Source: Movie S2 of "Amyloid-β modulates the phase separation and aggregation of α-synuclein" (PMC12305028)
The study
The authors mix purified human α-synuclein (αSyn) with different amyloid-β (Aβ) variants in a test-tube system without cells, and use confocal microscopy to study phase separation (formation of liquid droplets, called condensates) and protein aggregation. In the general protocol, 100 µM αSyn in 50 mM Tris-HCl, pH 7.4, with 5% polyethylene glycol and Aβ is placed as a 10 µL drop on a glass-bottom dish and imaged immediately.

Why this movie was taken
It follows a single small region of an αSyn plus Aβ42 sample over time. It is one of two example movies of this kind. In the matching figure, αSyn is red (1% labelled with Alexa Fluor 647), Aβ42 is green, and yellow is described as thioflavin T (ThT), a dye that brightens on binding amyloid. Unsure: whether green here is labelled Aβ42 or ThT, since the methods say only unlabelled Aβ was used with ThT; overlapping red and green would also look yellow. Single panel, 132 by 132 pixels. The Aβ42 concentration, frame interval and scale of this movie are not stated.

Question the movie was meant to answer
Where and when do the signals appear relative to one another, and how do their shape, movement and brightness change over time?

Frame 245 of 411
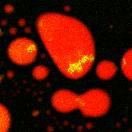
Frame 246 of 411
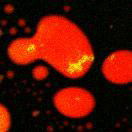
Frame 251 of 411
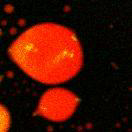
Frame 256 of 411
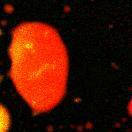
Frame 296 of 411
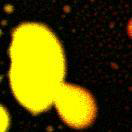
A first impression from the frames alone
Aβ42/ThT signal crosses the condensate as a broad sideways front, not outward from the strand or inward from the whole surface. Seen: with the outline almost fixed, the strong signal occupies the left side at 265-274 and then advances to the right. The right rim is last, although the left rim is among the first. The strand in the middle is only slightly brighter than its surroundings and makes no clear halo of its own. Known: diffusion in a liquid flattens a gradient, and interface-driven conversion would be expected to brighten the rim all round. Inference: a reaction front, an arrested liquid recording an external gradient, or one-sided supply of Aβ42 or dye fits better than seeding by every visible aggregate. The left core lies in the early region, so a single active seed there remains possible.

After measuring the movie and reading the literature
Amyloid glow sweeps across separate droplets too
The amyloid signal crosses the large α-synuclein droplet from left to right, but in a second movie 23 separate droplets light up in much the same direction and at a similar pace, so the apparent wave may reflect a gradient over the whole field rather than spreading from one amyloid-β clump.

What could not be tested comes first: the cause. No drop edge is visible, no sealed control exists among the movies, and S2 and S3 may be crops of one recording.

The first reader saw a broad sideways front in the large fused α-synuclein body. It is real, in one event. Left pixels rise before right ones while almost none are saturated, at all 7 thresholds tested. The strand throws no halo, and depth from the surface does not predict onset. Later clipping turns the graded ramp into a solid yellow block but does not create it.

The paper already draws this front in Fig. 4 and gives a speed of 394 nm/s, reading it as secondary nucleation spreading from one Aβ42 aggregate. The front is therefore not new. What the text does not discuss is whether continuous condensate is needed.

In S3, 23 separate droplets brighten in order along x: 0.373 frame per pixel, CI 0.343-0.399, R2 0.97 with size and y in the fit. Inside the S2 body the slope is 0.29-0.34. If a frame is about 2 s (inferred by matching Fig. 4 panels) and the Fig. 4 scale applies to S3, the sweep between droplets is about 0.38 µm/s, close to the published wave speed. In source Fig. 3A, 2 of 4 ThT panels at 10 min are clearly left-bright, one of them with no Aβ42.

I favour a field-wide gradient at about 60%. Evaporation near a drop edge is a plausible cause, inferred only. Fusion history adds to it in S2: the left droplet was already nearly twice as green when it merged.

Several measurements go the other way. Both aggregate-bearing S3 droplets are early, by 3 and 7 frames, and only one of the two converts first away from its aggregate. Slopes inside 7 S3 droplets range from 0.10 to 0.60, one being essentially flat. Condensation starts on the left but is not monotonic across S2 or mid-S3, so conversion does not simply follow droplet age. The order in x has an exception at x=62. Local growth rates fit either model.

So the reader's doubt about seeding by every aggregate is supported, and one-sided supply or an external gradient is favoured, but a contribution from the left core stays open. A decisive test is a sealed chamber, or imaging opposite edges of one drop: an imposed gradient predicts that the sweep vanishes or reverses, and a seeded front predicts spread from aggregates in all directions. If the gradient is right, v = 2√(Dκ) fitted to this front would not measure a secondary-nucleation rate.

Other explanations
1. Autocatalytic front from one Aβ42 aggregate (the paper's view), about 20%. For: the left core lies in the early region with a local minimum; 2 of 2 aggregate-bearing S3 droplets are early. Against: the strand starts no front; x predicts onset better than distance from the core; 22 S3 droplets without large aggregates follow x; in 1 of 2 aggregate-bearing droplets the far side leads. Kinetics do not separate the models: my rate, about 0.09/frame (0.045/s if 2 s/frame), is near 2κ from the paper's κ of 0.02/s.
2. Relay through the dilute phase (seeds or oligomers moving between droplets), about 10%. For: would explain order across gaps. Against: condensation also begins on the left well before conversion. Not tested directly.
3. Fusion history as the main cause, about 7%; likely a contributor. For: greener fluid entered from the left at frame 246. Against: S3 droplets that stay separate during conversion also have internal left-right slopes. Those droplets had fused earlier, so this is not a clean exclusion.
4. Clipping or display artefact, <3%: order is present in unsaturated pixels and at 7 of 7 thresholds.
5. Inward from the whole surface, <3%: r of depth with onset -0.12.
6. Focus or illumination tilt: not directly tested. Large droplets later reach a similar clipped plateau, but clipping weakens that argument.

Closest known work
Nearest: PMC12305028 (source, opened). Same front in the same movie, attributed to one Aβ42 aggregate. Left as new: the measured ordering across separate droplets, at a similar slope, which its figures partly show but its text does not discuss.
PMC9992821 (opened at passages): αSyn condensates with ThT; Movie S1 is titled condensate formation at the edge of a drop. Same system; passages read report no ordered sweep of conversion.
PMC10533390 (opened at passages): hnRNPA1 amyloid promoted at the droplet interface, a geometry not seen here.
PMC12395293 (opened at passages): αSyn with Aβ40, same drop-cast assay; no front in the passages read.
PMC8954583 (abstract only): evaporating PEG-dextran drops phase-separate in patterns; no amyloid.
Ref. 40 of the source (spatial propagation) was not identified or opened.

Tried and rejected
The first between-droplet fit in S2 had only two droplets and was discarded. The S2 fit with five droplets has a useless confidence interval; only the order is used. Condensation timing by column is confounded by aggregates and is not monotonic in S2 or mid-S3, so a strict age clock was dropped. Spatial matching of S2 and S3 found no convincing overlap. Drift was mostly small and leftward, mixed with fusion, and is not used as evidence for flow. Searches for amyloid fronts across droplets returned nothing matching.

